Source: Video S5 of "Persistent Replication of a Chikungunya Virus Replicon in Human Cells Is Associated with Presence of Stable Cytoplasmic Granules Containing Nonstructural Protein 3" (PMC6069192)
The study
The authors made human HuH-7 liver carcinoma cells that stably carry a noncytotoxic, puromycin-selected CHIKV replicon encoding SNAP-tagged nsP3 and ZsGreen. They use high-resolution fluorescence microscopy to study where nsP3 is found in these cells and how it behaves over time.

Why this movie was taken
It belongs to a set of fast live recordings of nsP3-containing granules, made by instant structured illumination microscopy (iSIM) at 37°C. SNAP-nsP3 was labelled with the dye BG-TMR-Star and is shown in grayscale; ZsGreen is not shown. Each clip is a cropped, deconvolved single focal plane, one image every 88 ms, with contrast set for the tracked objects. Clips for Tracks 8, 9 and 10 are given with the manually traced track overlaid as a coloured line or hidden ("Track X hidden"). The overlaid line is an annotation, not fluorescence. The printed clock is in seconds and milliseconds and applies to individual clips, not the whole file. Scale bar 2 µm.

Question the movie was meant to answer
How do individual nsP3-containing objects behave in living cells over a period of seconds?

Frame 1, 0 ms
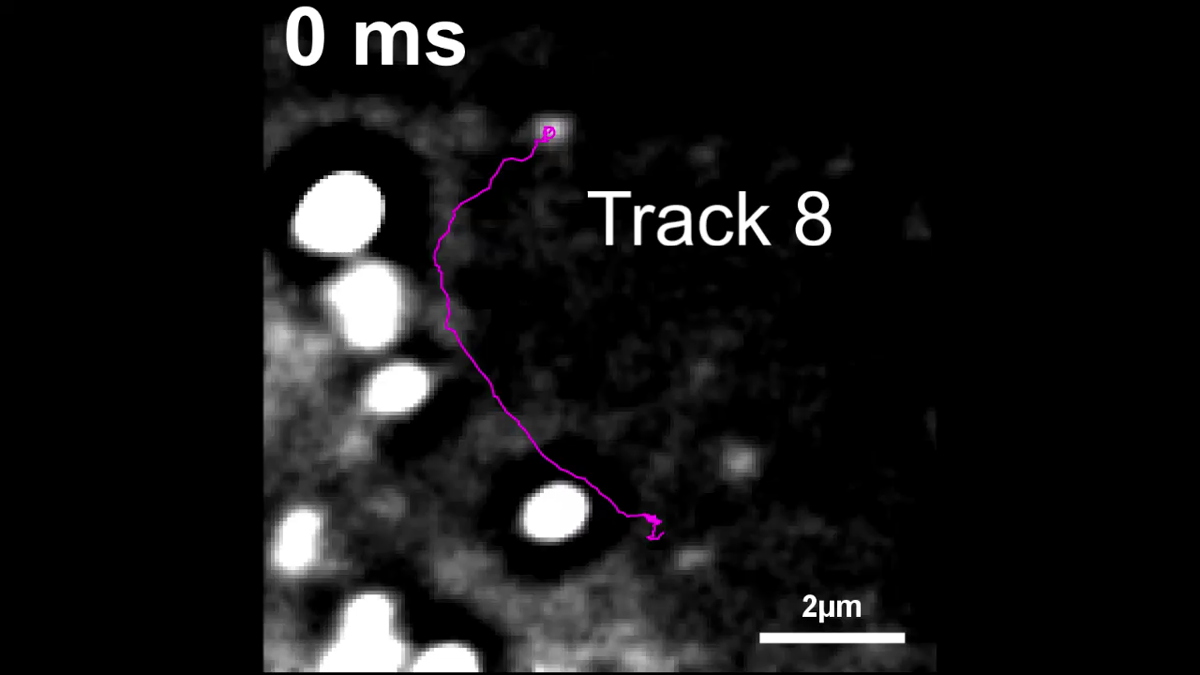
These HuH-7 cells persistently carry a CHIKV replicon that makes the viral replication proteins but, in a noncytotoxic form, lets its host survive. nsP3 is a component of the viral replicase. In earlier work with a SNAP-tagged CHIKV replicon, nsP3 also kept its partnership with the host protein G3BP, and small nsP3 granules at the top or bottom of the cell sat by double-stranded RNA, whereas rod-like clusters deeper in the cell rarely did (PMC5515888). An nsP3 body may therefore be a replication site or not. Here the SNAP tag binds TMR-Star covalently, so the signal reports nsP3 itself, not RNA or replication activity. The recording asks whether nsP3 assemblies stay put, jiggle within the crowded cytoplasm, or are carried along the cytoskeleton.

At the start, nsP3 is distributed very unevenly. Several rounded, nsP3-rich granules, roughly 0.7 to 1.3 µm across and some touching, cluster in one part of the cytoplasm, while much fainter, smaller puncta are scattered beyond them. The dark rims around the large granules may come from deconvolution, so they need not be nsP3-depleted zones. The tracked object is one of the dim puncta, at one end of an annotated path spanning nearly 6 µm. That path, drawn in advance, is knotted at both ends with a long run between, hinting at local confinement interrupted by transport, possibly motor-driven. No movement is visible yet.

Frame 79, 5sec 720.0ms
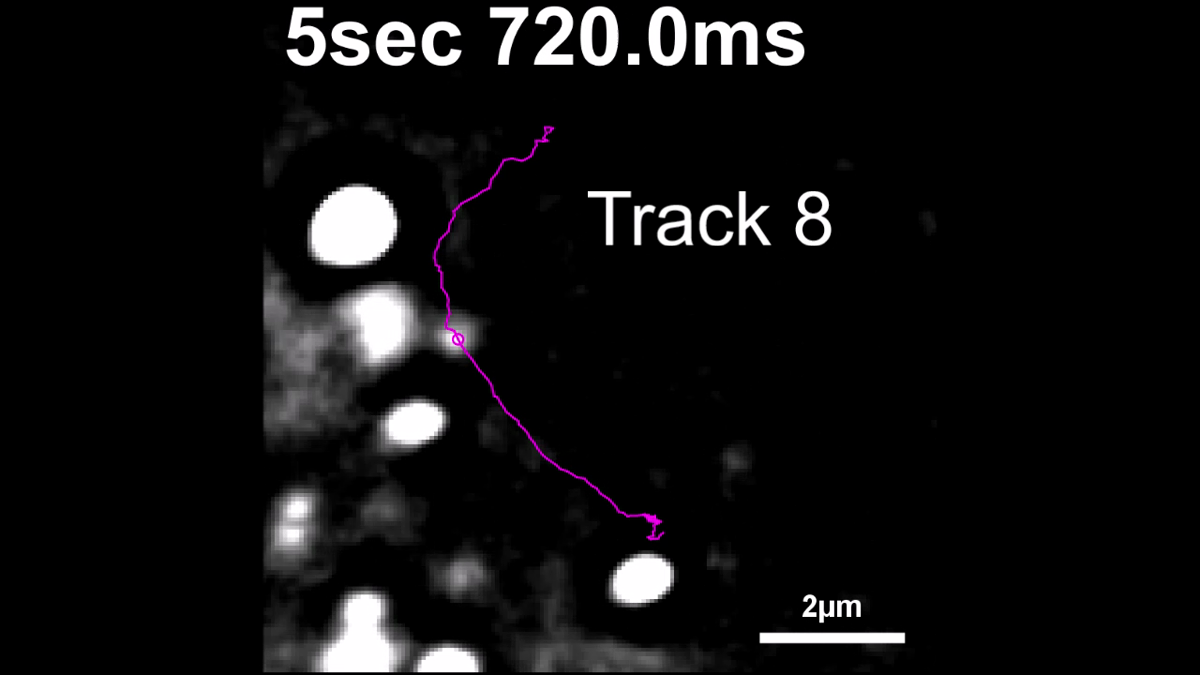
The dim nsP3 punctum is now being carried across the cytoplasm. It creeps only about half a micrometre in the first 1.8 s, then runs in a sustained direction at roughly 1 µm/s, slowing to about 0.4 µm/s as it rounds the cluster of large granules. By now it has covered about 3.5 µm of curved path. Such persistence is hard to explain by diffusion, and the speed matches purified dynein and kinesin-3 on microtubules, about 0.8-1.5 µm/s (PMC10662051). The punctum is therefore probably cargo on a curved track, though no cytoskeleton is labelled. It passes close to the large granules and still appears distinct from them.

Large assemblies move too: the isolated granule shifts about 1.5 µm in an advance, a near-pause and a renewed advance, possibly intermittent pulling. Several clustered granules shift modestly the same way, suggesting local flow or shared tethering, but the lowest granules and a distant punctum barely move, arguing against whole-field drift. The fading haze may reflect bleaching or focus rather than nsP3 loss.

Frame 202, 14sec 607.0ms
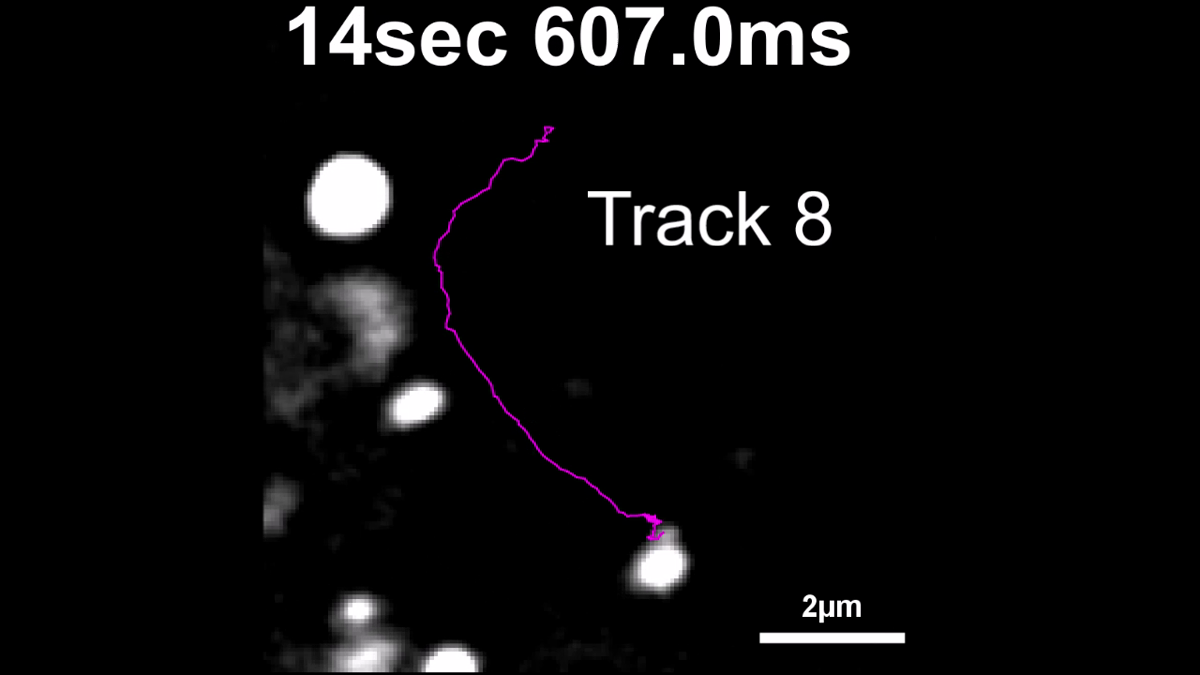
The nsP3 punctum finishes its run and switches from transport to confinement. It leaves the clustered granules at about 0.7-1 µm/s, covering nearly 4 µm by 10 s without visibly reversing. That persistence strengthens the case for motor-driven cargo. It then jitters within a few tenths of a micrometre for about 2 s, perhaps because its motor detached or stalled, or because it became tethered.

The isolated large granule next comes to the punctum. This granule had moved away until about 10 s, then returned by about 0.6 µm, while the punctum moved only about 0.2 µm toward it. By about 12.3 s they touch, and the punctum looks like a small bud on the granule until the end. This may be docking or early fusion, but overlap in one focal plane is also possible, and no mixing is resolved. The granule's reversal suggests bidirectional pulling or elastic tethering.

One clustered granule dims to a curved remnant. As other granules and the haze also weaken, it has probably left focus or bleached rather than dissolved.

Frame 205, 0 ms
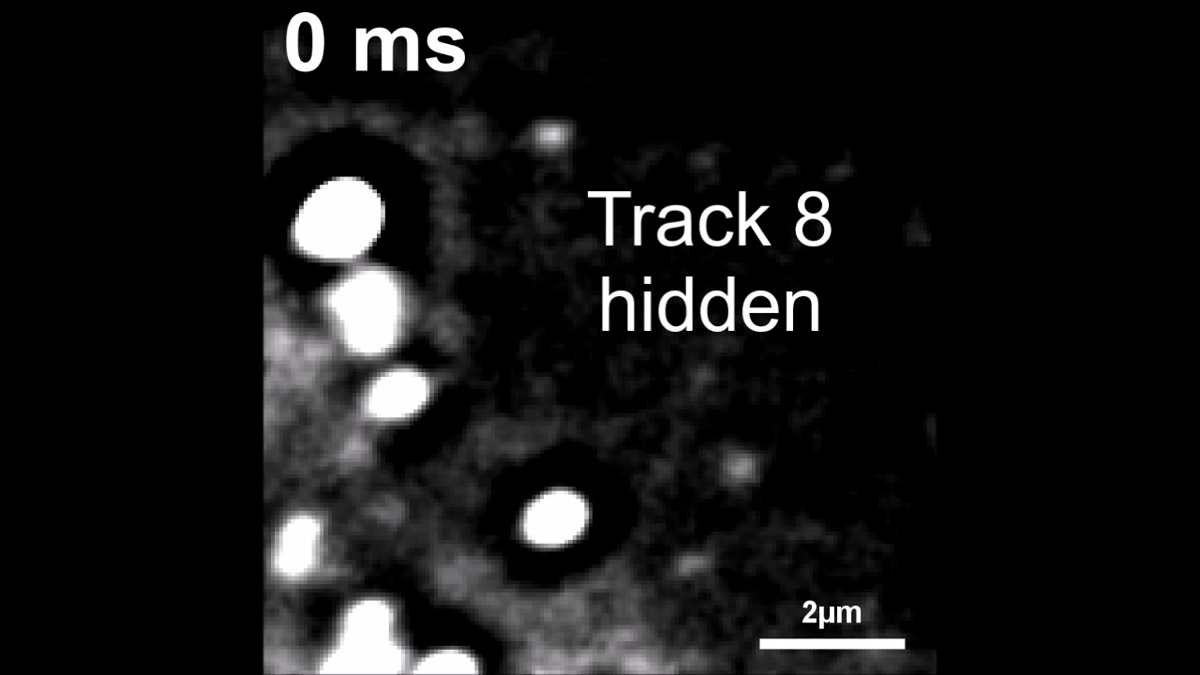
The punctum stays against the large granule through the last moments of the recording. The same sequence then restarts with the path hidden, so the brighter granules and haze, and the separated partners, are not recovery or undocking. This second showing lets the punctum be followed unobstructed but isn't independent evidence.

Comparing the recording's start and end shows how unequally neighbouring nsP3 assemblies are displaced. The dim punctum ends nearly 6 µm from where it began, and the isolated granule about 1.6 µm. The uppermost clustered granule ends only about 0.3 µm away, and the elongated one about 0.3 µm away in a different direction, while a distant punctum moves less than 0.2 µm. These endpoints hide excursions: the elongated granule went out about 0.75 µm and came most of the way back, and the uppermost one also moved out and reversed, at similar times to the isolated granule. A shared elastic network pulling unequally on several granules fits this better than wholly separate attachments, although only the punctum made a long run. The uppermost granule also ends rounder, which could be relaxation of a deformable, liquid-like body, or simply rotation or a focus change.

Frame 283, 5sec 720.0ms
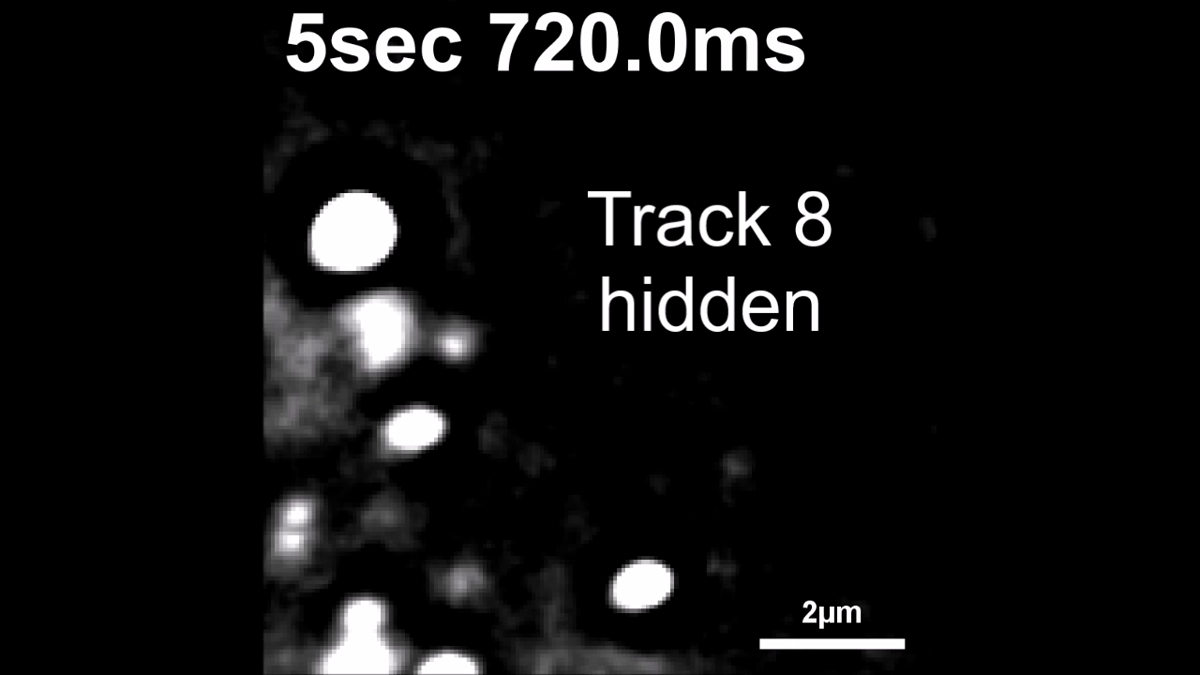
The replay again shows the nsP3 punctum moving from confinement into transport. With the path hidden, its run looks less uniform: after its slow start it travels at about 1 µm/s from 1.8 to 3.5 s, slows to about 0.7 µm/s, and drops to roughly 0.4 µm/s beside the clustered granules. It stretches along its path at 3.8 s, from deformation or motion blur, then nearly fades before brightening again. Because nsP3 haze and bleaching affect this area, the rebrightening probably means a brief excursion in depth, as expected of cargo rounding an obstacle, rather than nsP3 loss and regain.

Three clustered granules shift about 0.3-0.5 µm in roughly the isolated granule's direction, but with different timing, so a transient mechanical linkage between them is possible. The small granule at the cluster's edge resolves into two lobes between 1.3 and 1.9 s, blurs, and resolves again from about 4.7 s, suggesting closely apposed assemblies rather than fission.

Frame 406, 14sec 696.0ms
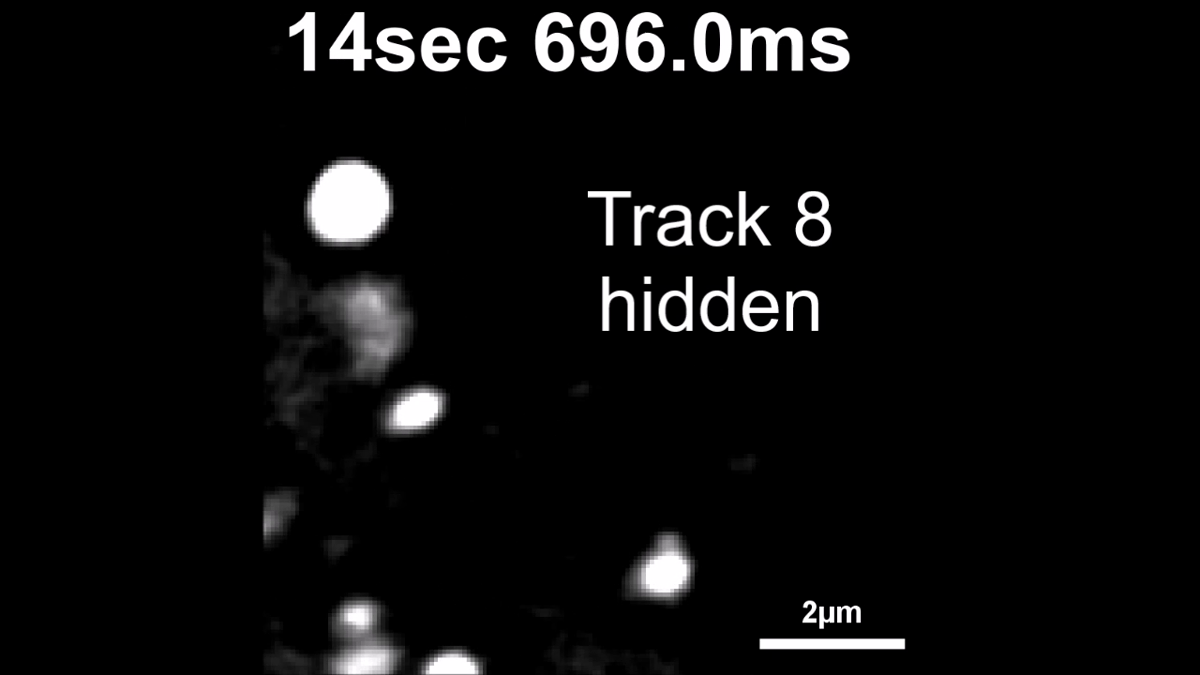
The replay is the same event, but with the path hidden, the punctum speeds up over the second half of its run, from about 0.7 to nearly 1 µm/s, then stops abruptly at about 10 s. That pattern suits motor cargo that has detached or stalled. Over the next 3 s the isolated granule comes back about 0.6 µm and does most of the closing. The punctum then stays as a bud for more than 2 s, its centre settling from about 0.6 to 0.4 µm from the granule's without merging. This favours contact or overlap over rapid liquid-like fusion.

The granule does not return alone. Over the same 3 s the uppermost and elongated granules move about 0.4-0.5 µm the same way, while the lowest granules and distant punctum hardly shift. This strengthens the case for local coupling, perhaps recoil of a shared cytoskeletal or membrane network. A second dim punctum, not annotated, travels about 1.9 µm between 9.6 and 14.1 s at roughly 0.4 µm/s, crossing the tracked punctum's earlier path. It goes much farther than the granules recoil, so it is probably being transported itself. The uppermost granule rounds up during this reversal, possibly as tension eases, though tilting is equally plausible.

A neighbouring granule fades mostly after 11.7 s, too abruptly for bleaching alone, so it probably left focus.

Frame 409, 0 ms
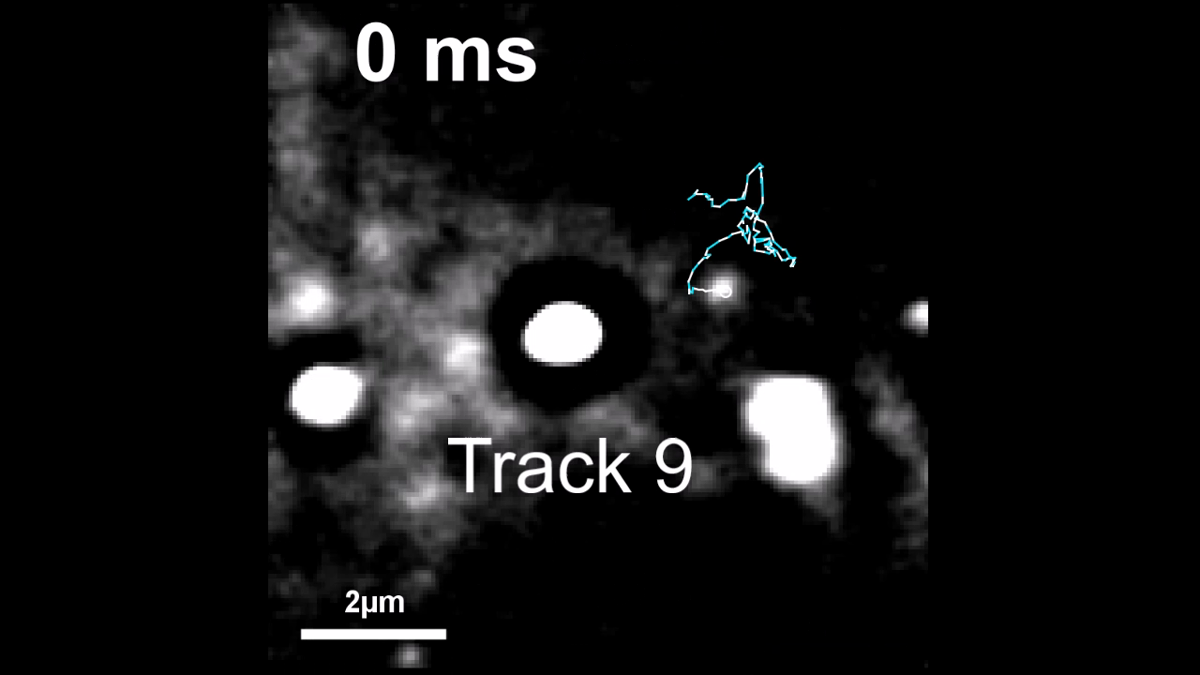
The Track 8 punctum remains a bud on its granule to the end of that clip, and the recording now cuts to another region, possibly of another cell, so the altered granules and haze are not a response. nsP3 again occurs as about 1 µm granules, small puncta and a patchy haze. The haze may be dispersed nsP3 or out-of-focus assemblies; its brightness can't be compared between clips because contrast is set for each.

The tracked punctum, about 0.5 µm wide, sits roughly 2 µm from two large granules. Its annotated path spans under 2 µm and ends only about 1.4 µm away, with a dense tangle and several short excursions that double back. This forecasts confinement broken by brief displacements, perhaps from tethering or competing motors, rather than Track 8's long run. No movement is visible yet.

One large granule is bilobed, suggesting two touching or incompletely merged assemblies, but its saturated signal could hide a boundary.

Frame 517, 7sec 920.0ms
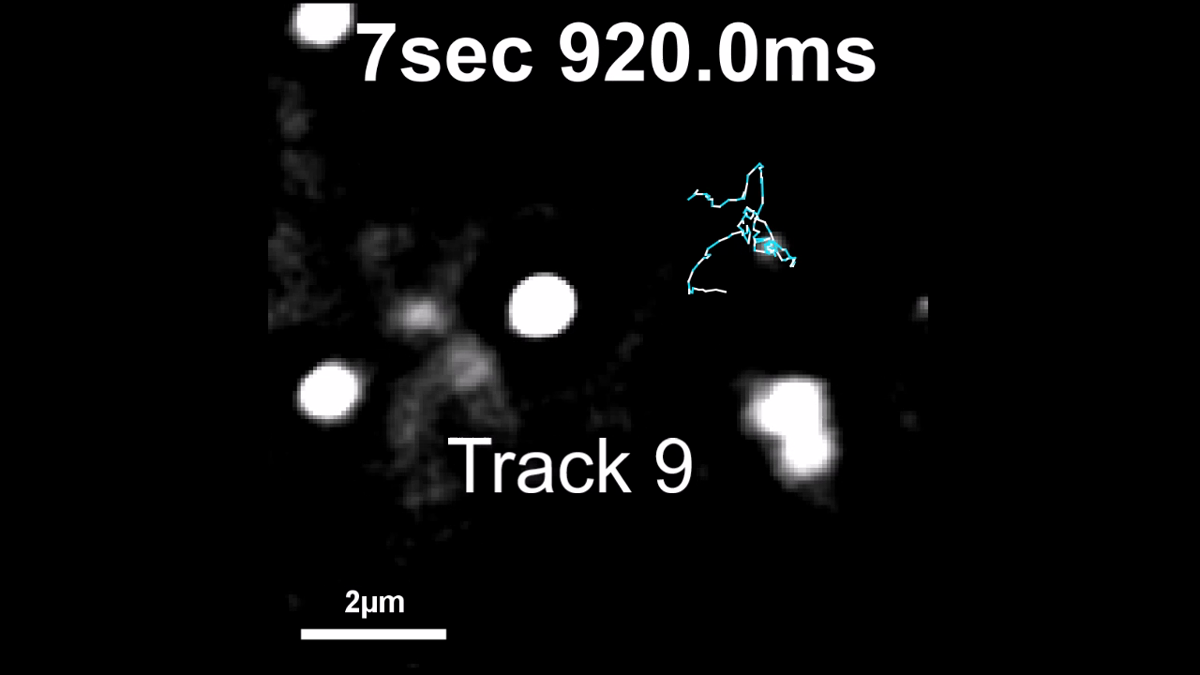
The tracked nsP3 punctum alternates between short directed moves and local confinement, as its path suggested. It shifts about 0.5 µm in the first 1.3 s, then turns and covers roughly 1.1 µm in the next 1.3 s, fast enough for motor transport. From about 2.6 to 5.3 s it wanders only a few tenths of a micrometre. It then moves another 0.9 µm and partly returns by 7.9 s. Brief motor engagement against a tether, or opposing motors, could explain this; switching between cytoskeletal tracks is also possible.

Another small punctum advances steadily about 1.5 µm toward the central granule at only 0.2 µm/s, suggesting slow pulling or local flow. The central granule shifts about 0.5 µm early and then nearly stops, while the left granule barely moves, so motion is local. A further large granule enters the crop.

The bilobed granule keeps its two lobes, arguing against rapid coalescence; its clearer notch may simply reflect less saturation as the signal bleaches. The fading haze likewise need not mean nsP3 loss.

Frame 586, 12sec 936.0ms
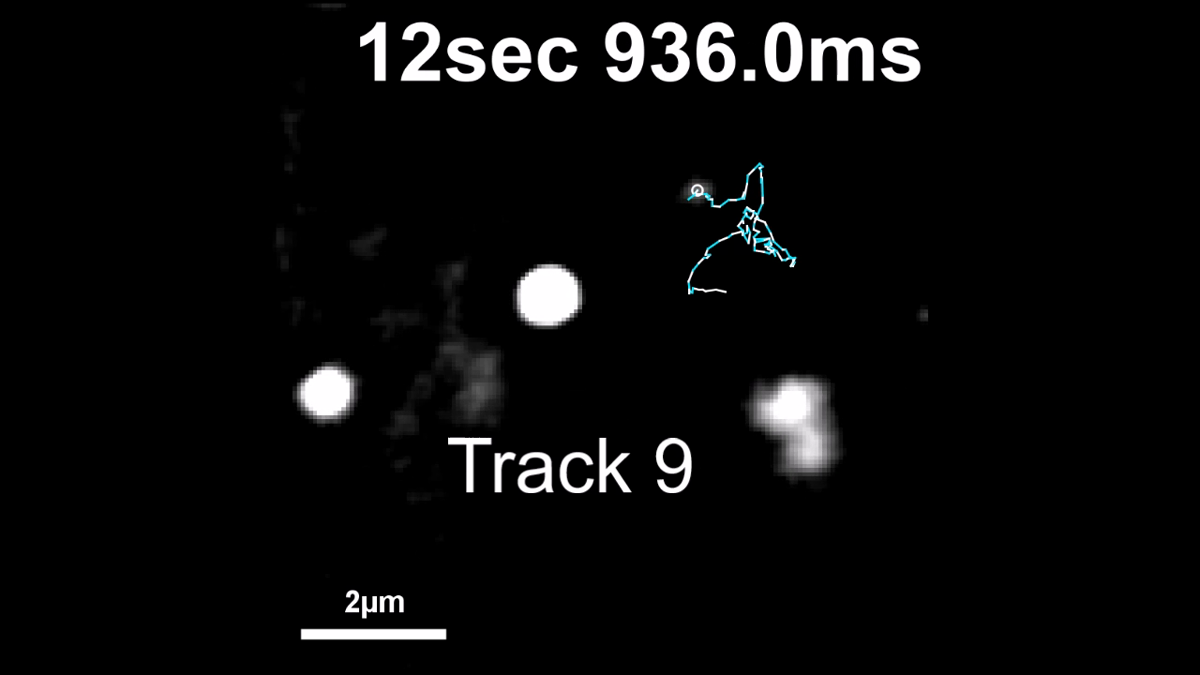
The tracked nsP3 punctum leaves confinement for a second bout of directed movement. It wanders only a few tenths of a micrometre until about 9.7 s, then runs roughly 1 µm in 1.6 s, starting near 0.9 µm/s and slowing toward a sharp turning point. From about 11.3 s it doubles back, then veers onto a new heading at about 1 µm/s before slowing again. Such abrupt turns between fast moves suit opposing motors or a switch between cytoskeletal tracks. A single elastic tether fits less well, because the new course does not return to the confinement site.

The slower punctum keeps its drift, but rather than docking on the central granule it closes on a second, resident punctum that already lay beside that granule. The two stand about 1 µm apart at 7.9 s and form a single fading patch by about 12 s, which could be contact, overlap or fusion. The central and left granules barely move, again arguing against whole-field drift.

The bilobed granule's signal falls late, probably through bleaching or defocus, revealing two lobes that still have not rounded into one.

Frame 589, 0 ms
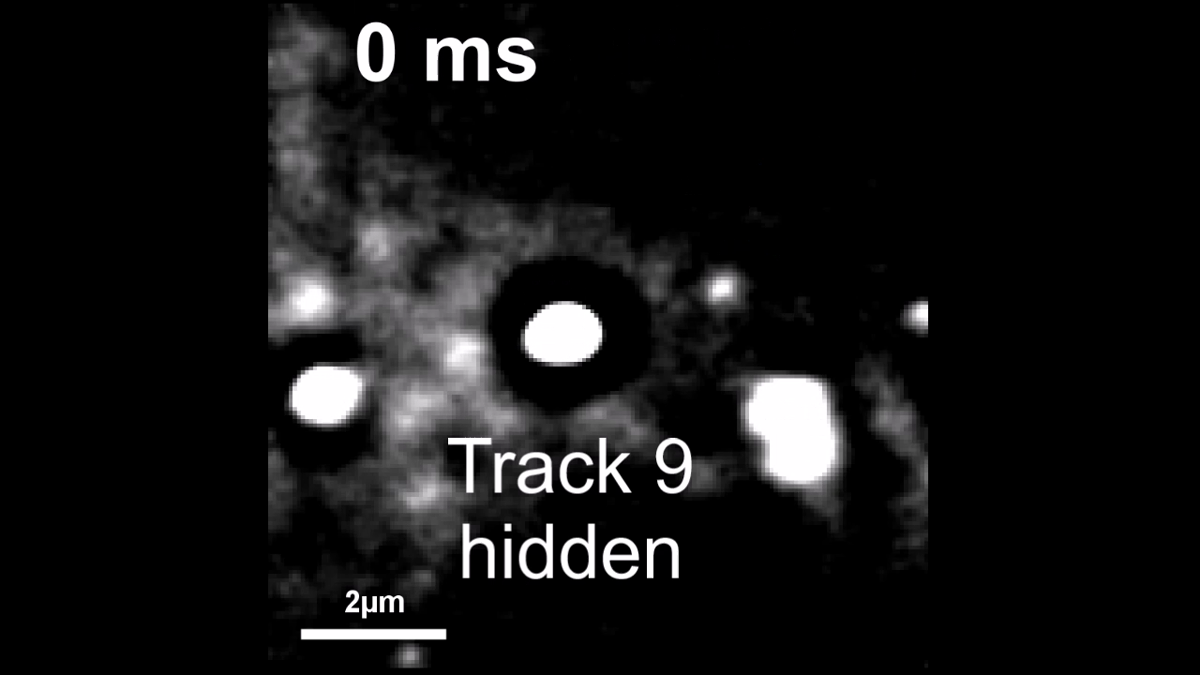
The Track 9 punctum ends its recording only about 1.4 µm from where it began, although its bouts of fast movement took it much farther than that along its path. Reversals and turns therefore cancelled most of its travel, whereas Track 8's single run gave a net shift of nearly 6 µm. The same sequence now restarts with the path hidden, so the brighter granules and haze are not recovery.

Comparing end with start, the central granule has shifted about 0.5 µm, while the left and bilobed granules and a small punctum at the crop edge lie almost where they began. Differing local attachments explain this better than bulk flow. The central and left granules both begin elongated along a similar axis and end rounder. Liquid-like relaxation is possible, but a shared change in saturated, bleaching signal may reflect imaging.

